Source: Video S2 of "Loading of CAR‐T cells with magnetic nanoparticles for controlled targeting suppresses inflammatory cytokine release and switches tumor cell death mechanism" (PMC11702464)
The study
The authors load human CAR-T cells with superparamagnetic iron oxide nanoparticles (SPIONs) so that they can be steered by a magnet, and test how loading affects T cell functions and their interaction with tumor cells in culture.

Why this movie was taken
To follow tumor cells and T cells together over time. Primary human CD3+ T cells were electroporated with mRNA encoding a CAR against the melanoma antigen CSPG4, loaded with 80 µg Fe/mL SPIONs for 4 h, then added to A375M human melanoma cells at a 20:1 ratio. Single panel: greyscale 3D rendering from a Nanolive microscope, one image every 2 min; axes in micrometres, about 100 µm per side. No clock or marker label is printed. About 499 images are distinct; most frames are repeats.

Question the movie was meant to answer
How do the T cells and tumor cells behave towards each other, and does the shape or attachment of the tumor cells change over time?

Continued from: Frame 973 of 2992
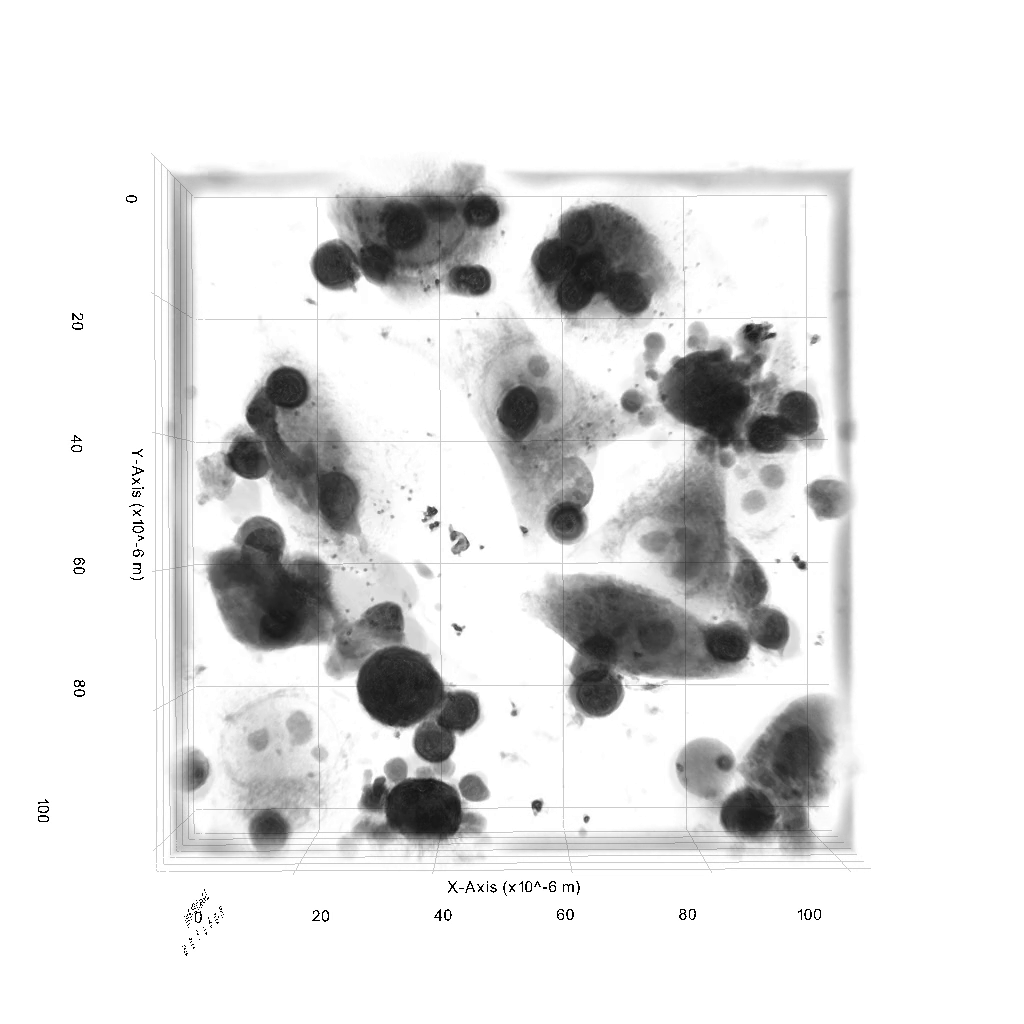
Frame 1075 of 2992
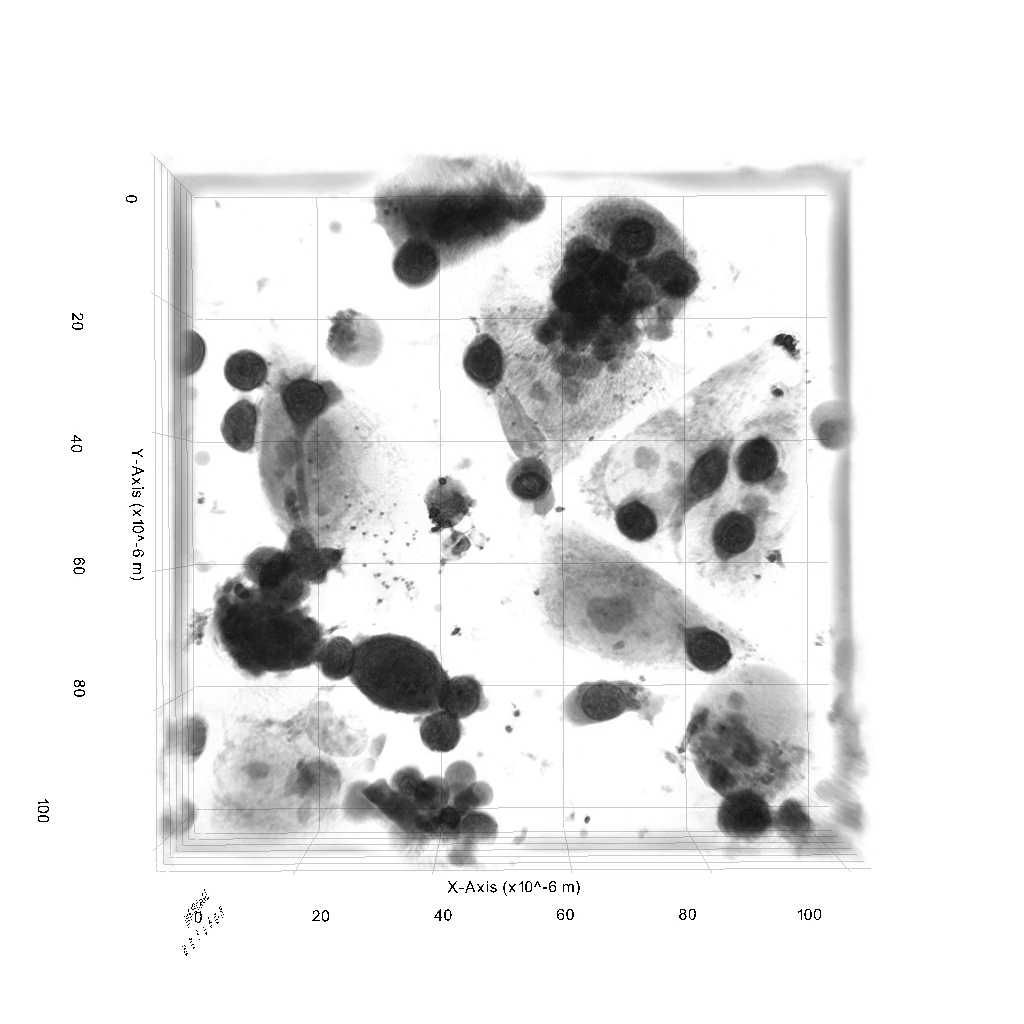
Over about 34 minutes, tumor cell death spreads to several sites, now with signs of membrane failure. The lower-edge melanoma cell loses its dense, rounded body and becomes a paler cluster of lobes, as expected for apoptotic fragmentation, although T cells may be among them. The contracted cell on the left, packed with T cells, changes from smooth to knobbly, which fits cortical contraction driving blebs.

The lower-right cell swells into a large, clear bubble over coarse, clumped contents. This suggests water entry through a leaking membrane, perhaps secondary necrosis, so its earlier paling was probably swelling rather than re-spreading.

The beaded body right of centre shrinks, then within about 5 minutes is displaced onto the top-right cell, with T cells bridging the two, and they merge into one ragged, dense mass. A body that moves this freely has lost its adhesions. It leaves exposed a spread cell with T cells crawling over it.

The central target stays flat, and its lower neighbour re-flattens, so contraction was again reversible. The older sphere becomes oval but remains dense.

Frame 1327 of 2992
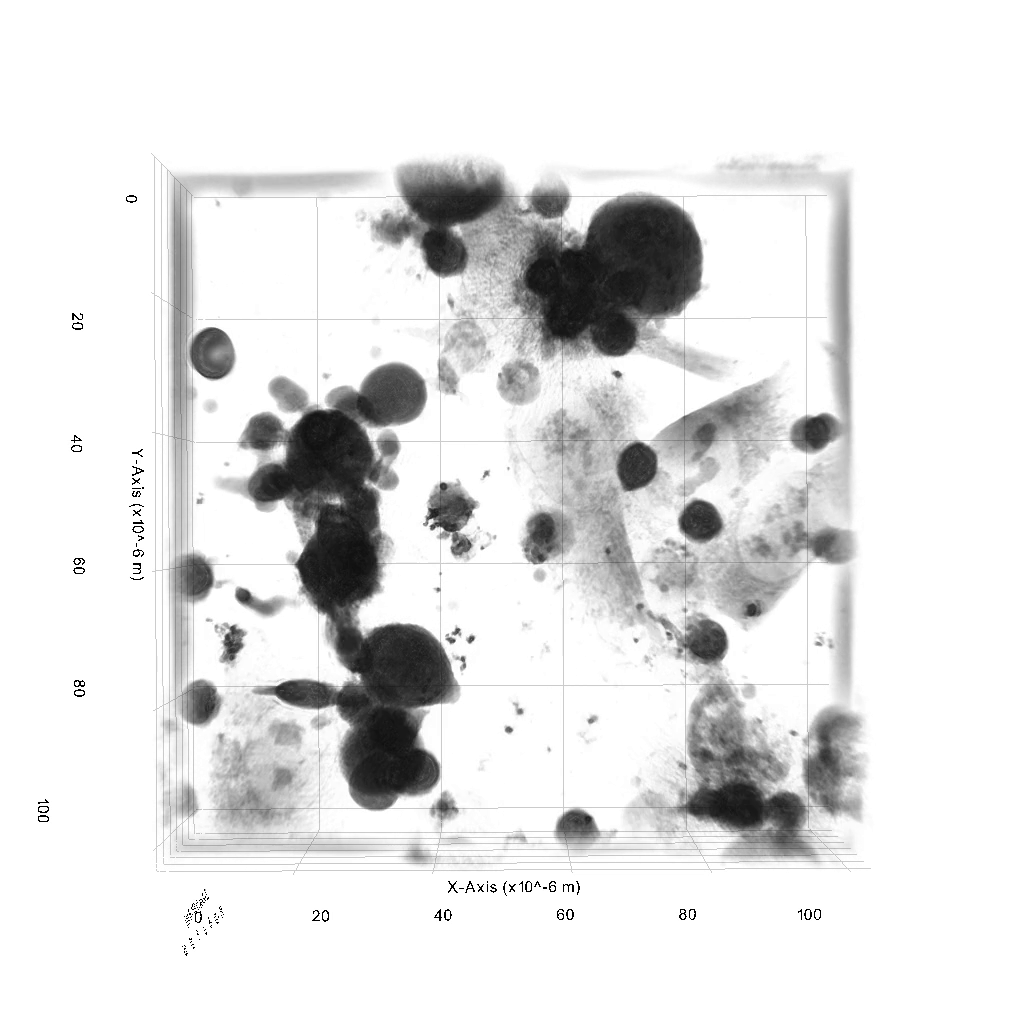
Over about 84 minutes, melanoma cells that had held on begin to detach abruptly. The flat cell on the left, which survived the earlier rosette, stays spread for about an hour with T cells lining its flank. Within about 5 minutes it becomes a dense sphere some 20 µm across, and it then shrinks while round lobes appear around it. Rapid adhesion loss followed by volume loss and blebbing fits a lethal CAR hit, possibly after sublethal ones added up, though some lobes are probably T cells. Near the top right, the dense, ragged mass turns into a smooth sphere over 20 µm across only minutes later.

The central target takes the opposite course. It creeps up toward the top of the field, beneath that mass, and stays spread and attached with nucleoli visible. It thereby becomes the top spread cell, although T cells had crowded over it earlier.

The lower-right cell's bubble collapses, leaving pale, clumped remains, which supports membrane rupture. The lower-edge lobes separate into T cell-sized bodies, weakening my fragmentation reading; a new dense sphere nearby may be that tumor cell or one that drifted in.

The central target's former lower neighbour moves into the centre, where it elongates and thins but remains attached, so killing is still uneven. Pale, granular cells beside it are probably dying T cells.

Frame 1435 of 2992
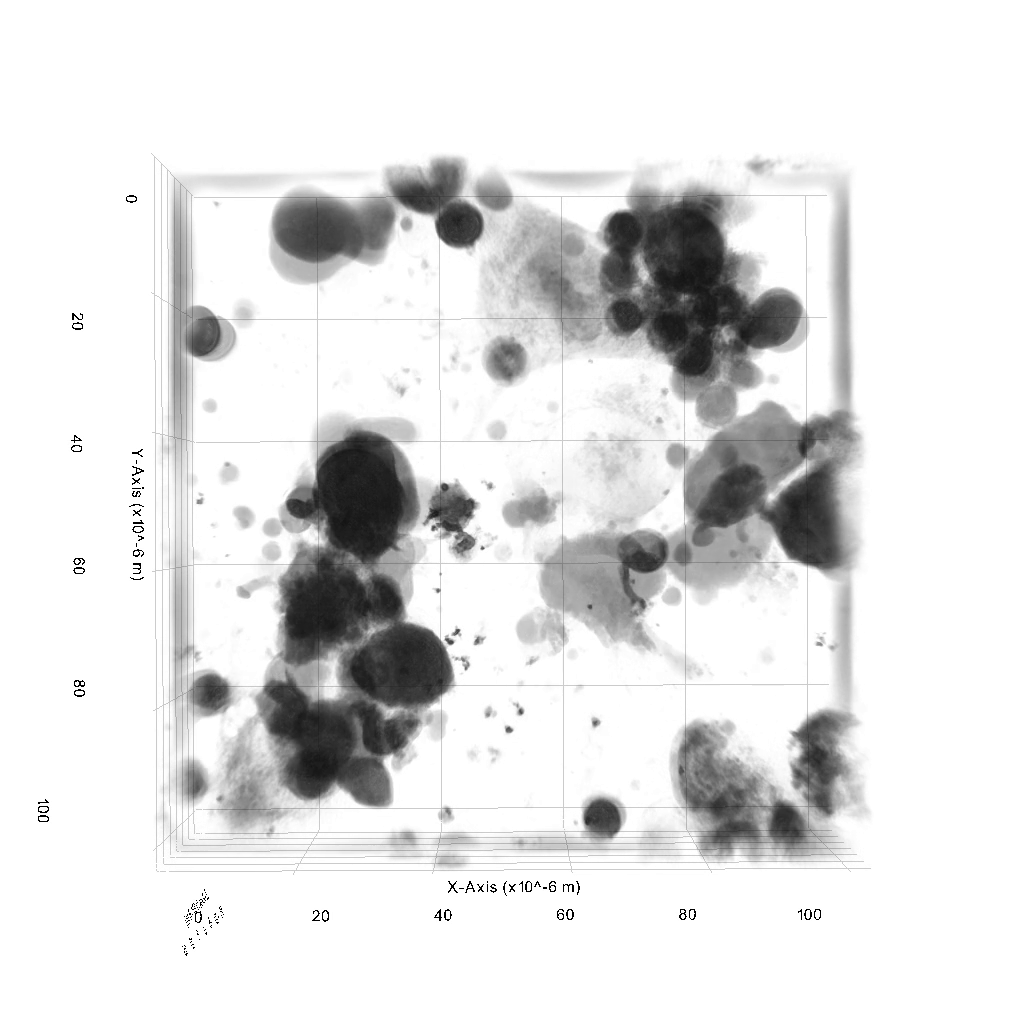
Killing now reaches the melanoma cells that had held out longest. Over about 36 minutes, the far-right cell, still flat with clear nucleoli and T cells at its edge, contracts into a dense body within about 6 minutes. Its neighbour follows around mid-interval, within an image or two, and then stays dense while small beads gather at its edge. Rapid adhesion loss and cortical contraction fit a lethal hit. The pale, doubled outlines at the very end come from two time points blended in the rendering, so they are not evidence of leakage.

The flat cell now in the centre takes another route. It stays flat for about 20 minutes, then its lower extension separates where a T cell sits, and a thin, round outline about 25 µm wide surrounds fading contents. Membrane injury by perforin, with water entry, would explain such ballooning without prior rounding; a very thin, re-arranged cell edge is also possible. My use of attachment as a sign of survival was therefore too simple.

The large top-right sphere shrinks and becomes knobbly among many round bodies; blebbing is likely, but many are T cell-sized. The left-hand mass goes from knobbly back to a compact, smooth body, as if its cortex had pulled its blebs in. The top cell stays spread, so death remains uneven.

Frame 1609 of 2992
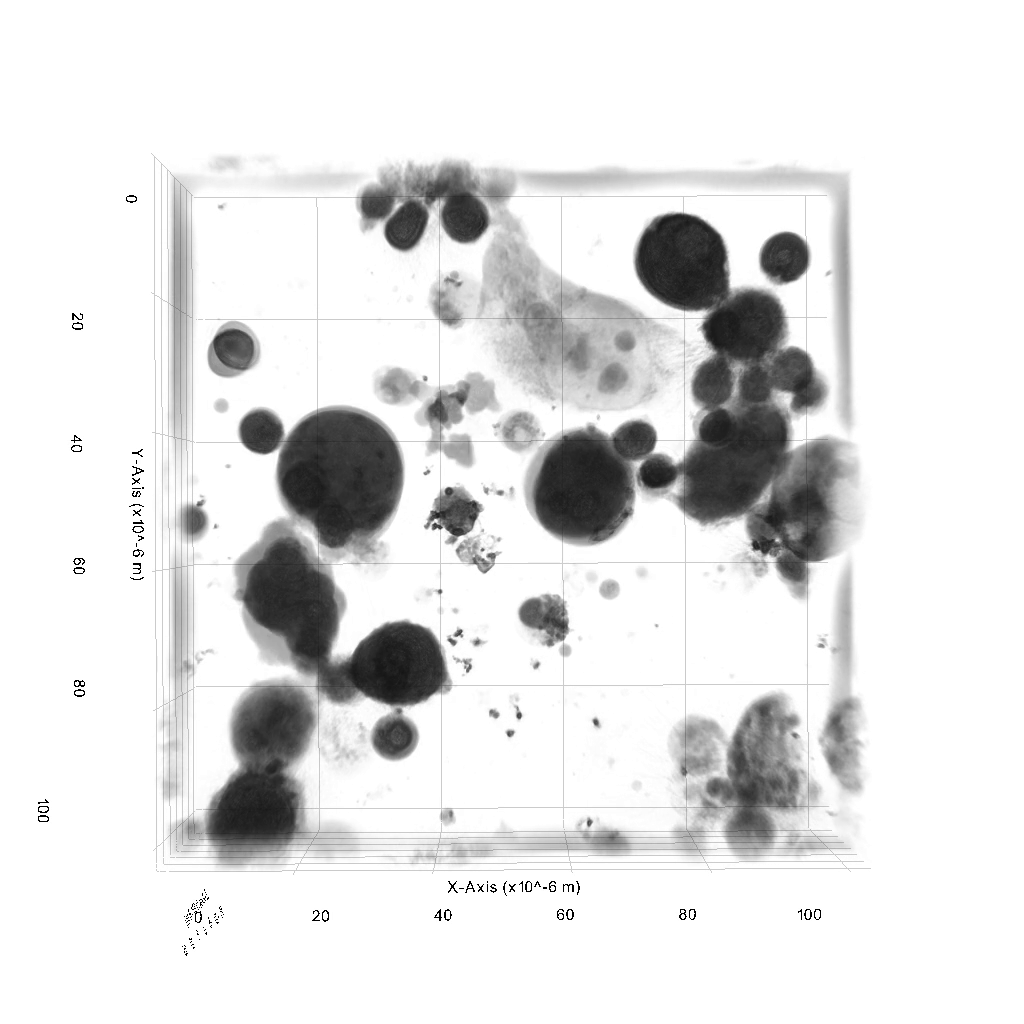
Tumor cell detachment becomes nearly general over about 58 minutes. Within the first few minutes, the thin, balloon-like cell in the centre gives way to a dense, rough body. A cell that had leaked its contents would not regain density, so my reading of water entry and leakage was probably wrong. An actomyosin cortex that pulls a thinned or ballooned cell back together is more likely.

This central body then becomes studded with round beads, consistent with blebbing plus clinging T cells. Around two-thirds of the way through, a smooth sphere about 14 µm across separates from it within about 4 minutes, leaving a smaller, rough remnant, and by the end the sphere sits in the body's place. It is probably the same tumor cell, rounding up and pulling free of its blebs and attached material. The top-right mass similarly resolves into smoother spheres, while the left-hand mass rounds up to about 20 µm. The spread cell at lower left is lost, with only dense, round bodies remaining.

The top cell is the clear exception: its nucleus and nucleoli are sharp, but its margin draws in late, leaving fine fibres. Pale, granular T cells nearby suggest continuing effector death.

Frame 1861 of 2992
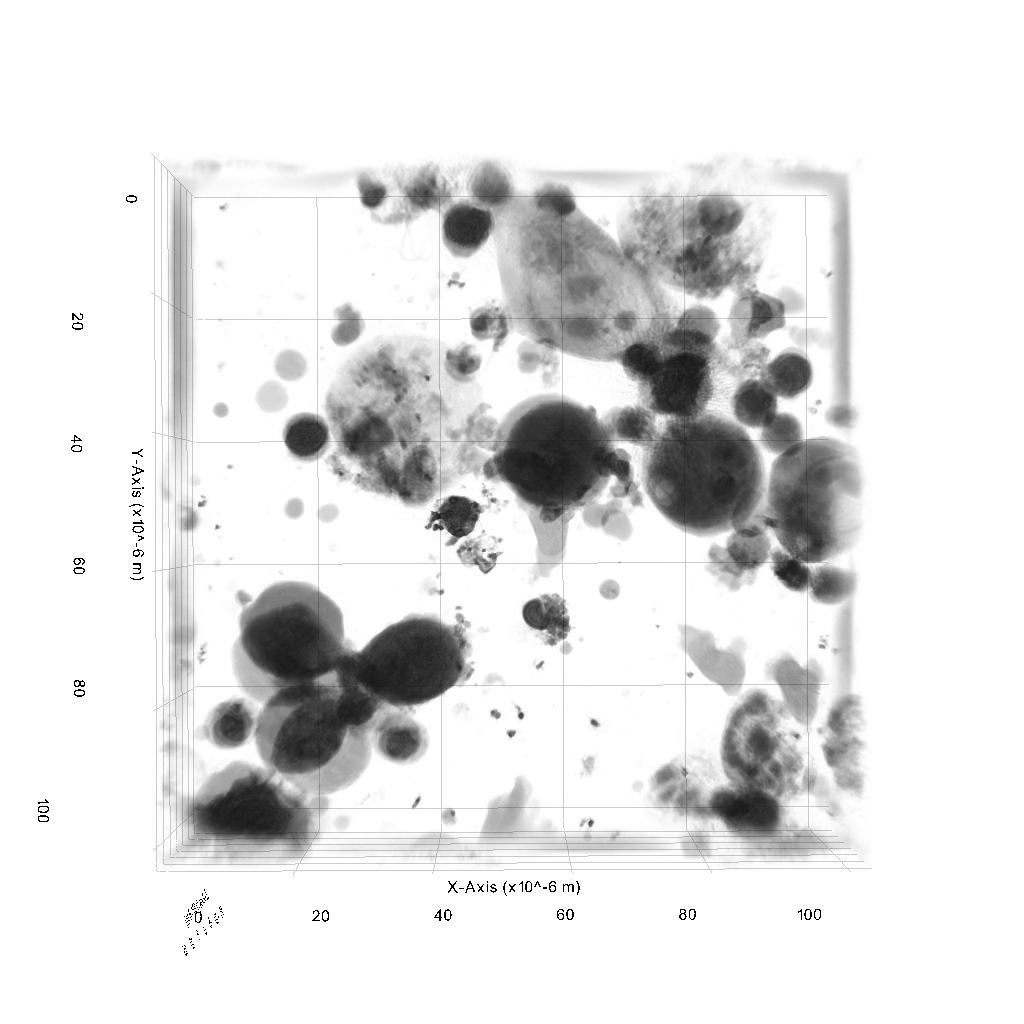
Two melanoma cells that had already rounded up now lyse, so killing moves from contraction to membrane failure. Over about 84 minutes, the left-hand sphere stays dense for roughly the first half, then turns pale within about 14 minutes and becomes a swollen, granular ghost. The top-right sphere roughens and pales around the same time. Loss of dry mass while coarse clumps remain fits rupture and escape of soluble protein, probably secondary necrosis after apoptosis, although direct perforin damage is possible. Unlike the cell that ballooned and then condensed earlier, these cells have not regained density.

The central sphere stays dense at about 16–17 µm, with internal round profiles that could be vacuoles, while T cells collect at its sides. Its right-hand neighbour rounds up completely. In the lower-left group, the first target to round up is still dense, whereas a cell below it turns mottled and paler, perhaps an earlier stage of injury.

The top cell remains spread with visible nucleoli, despite T cells crossing it. Fine fibres near its margin fan out from a small, dense round body about 10 µm across that lies against it, so they do not show that its own attachment is failing.

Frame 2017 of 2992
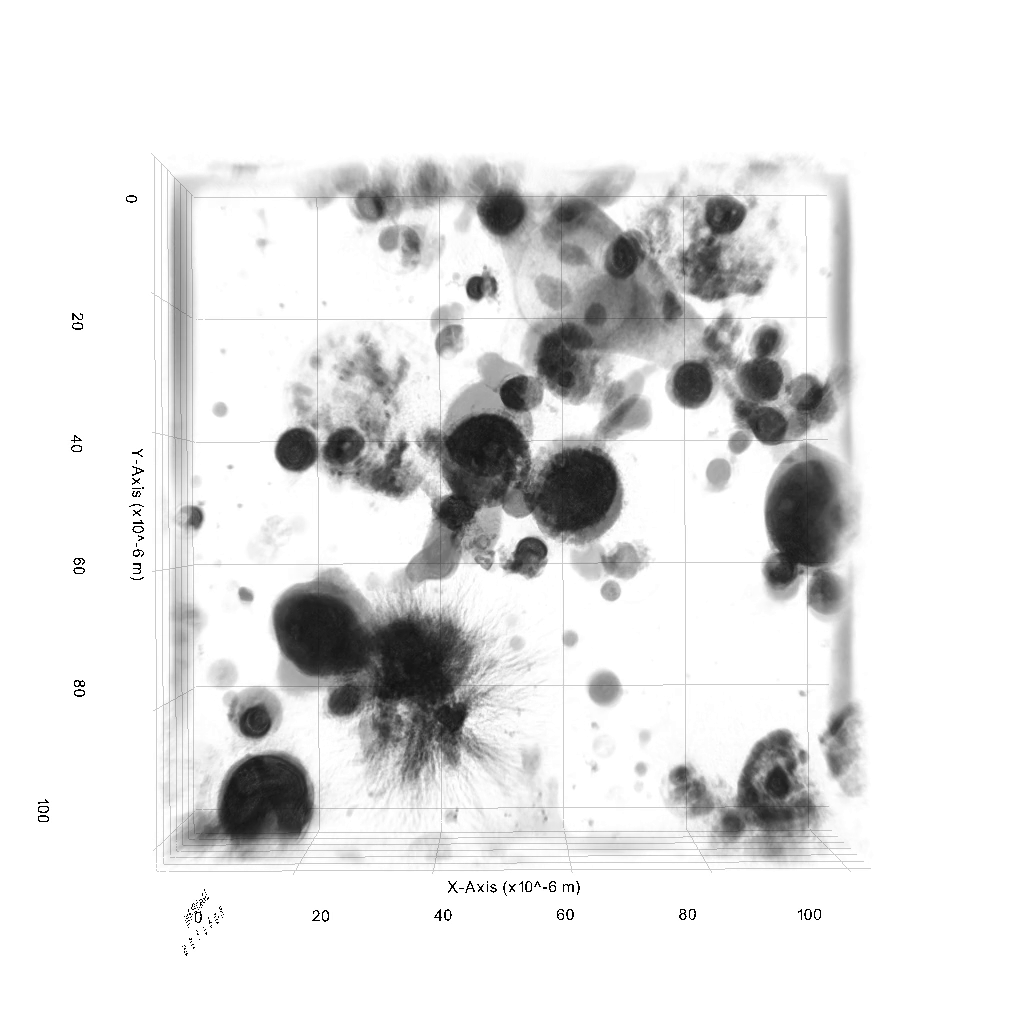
Rounded melanoma cells now diverge into shrinkage and surface disruption over about 52 minutes. The central sphere and its right-hand neighbour lose volume together, shrinking from about 15–17 µm to about 13 µm while becoming denser and pitted with pale spots. That fits apoptotic volume decrease, with water leaving through a still largely sealed membrane. They drift as a pair with a T cell between them, so neither is anchored.

In the lower-left group, the first target to round up, a dense sphere for most of the movie so far, loses its smooth outline: its surface turns fuzzy, then knobbly, and it broadens. The mottled cell below it becomes granular and presses against it; then, within roughly the last 20 minutes, fine spikes radiate from both into previously empty space. Because no spread cell edge lay there, these are unlikely to be retraction fibres. They could be filopodia from a cell trying to re-attach, late-apoptotic protrusions or released fibrous material.

The two lysed cells persist as fading ghosts, supporting irreversible rupture. The top cell thins but stays spread, with visible nucleoli, despite T cells on it.

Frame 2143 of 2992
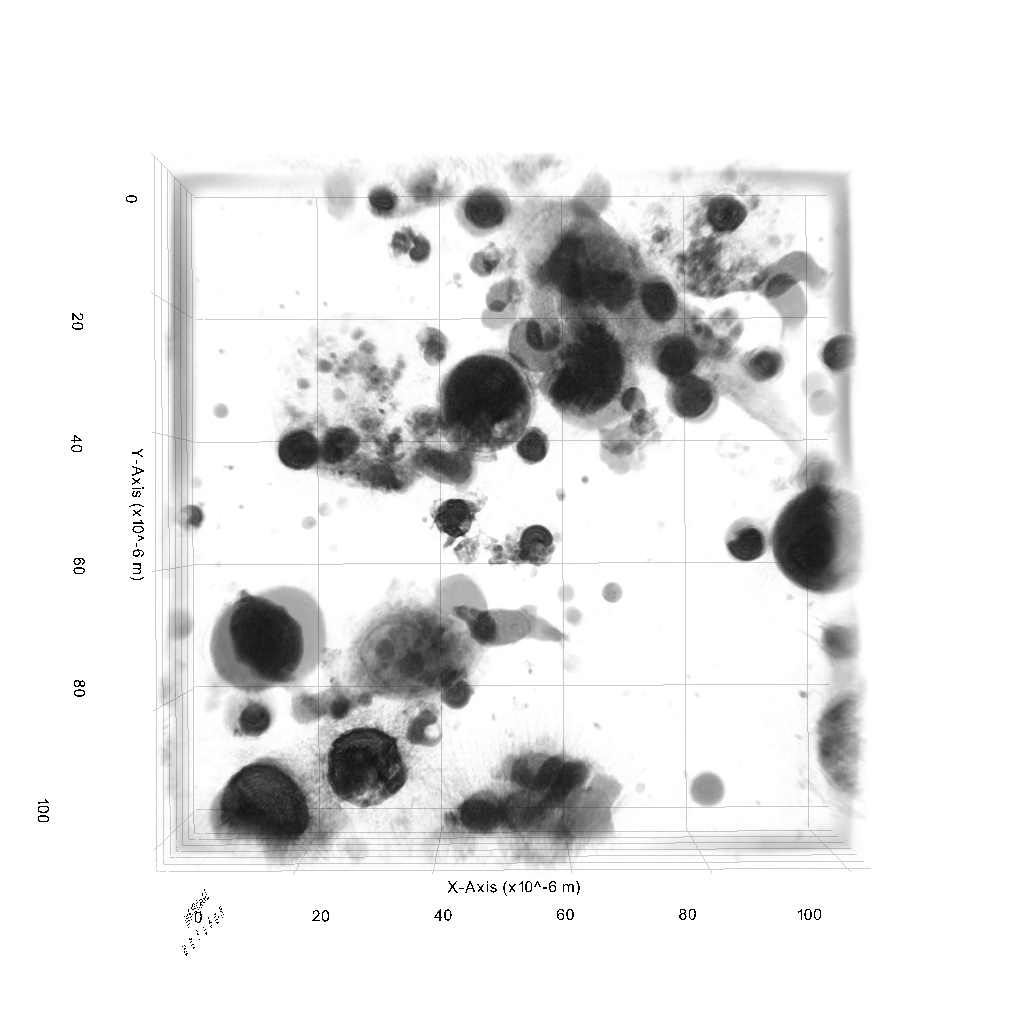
The first melanoma cell to round up now recovers, after about nine and a half hours as a dense sphere. Within about 14 minutes, the upper part of the spiky mass, which came from that sphere, opens into a flatter cell. By the end of this roughly 42-minute interval, it shows a clear nucleus with several nucleoli and few spikes. Its rounding and shrinkage had therefore not meant death: it had let go, contracted and survived. The spikes on this cell fit filopodia-like, actin-rich extensions that probe for adhesion during re-spreading. The lower part instead becomes a dense, rounded body with a creased surface, still fringed by fine fibres midway, so the mass held two cells with different fates. The large sphere beside them separates and drifts away.

The central pair moves toward the top cell without much further shrinkage, with T cells passing between them. Elongated, tailed T cells, one beside the recovered cell, show that some effectors remain motile. The top cell narrows and thickens, then T cells crowd over it and hide its nucleus; attachment persists, but its viability is less certain.

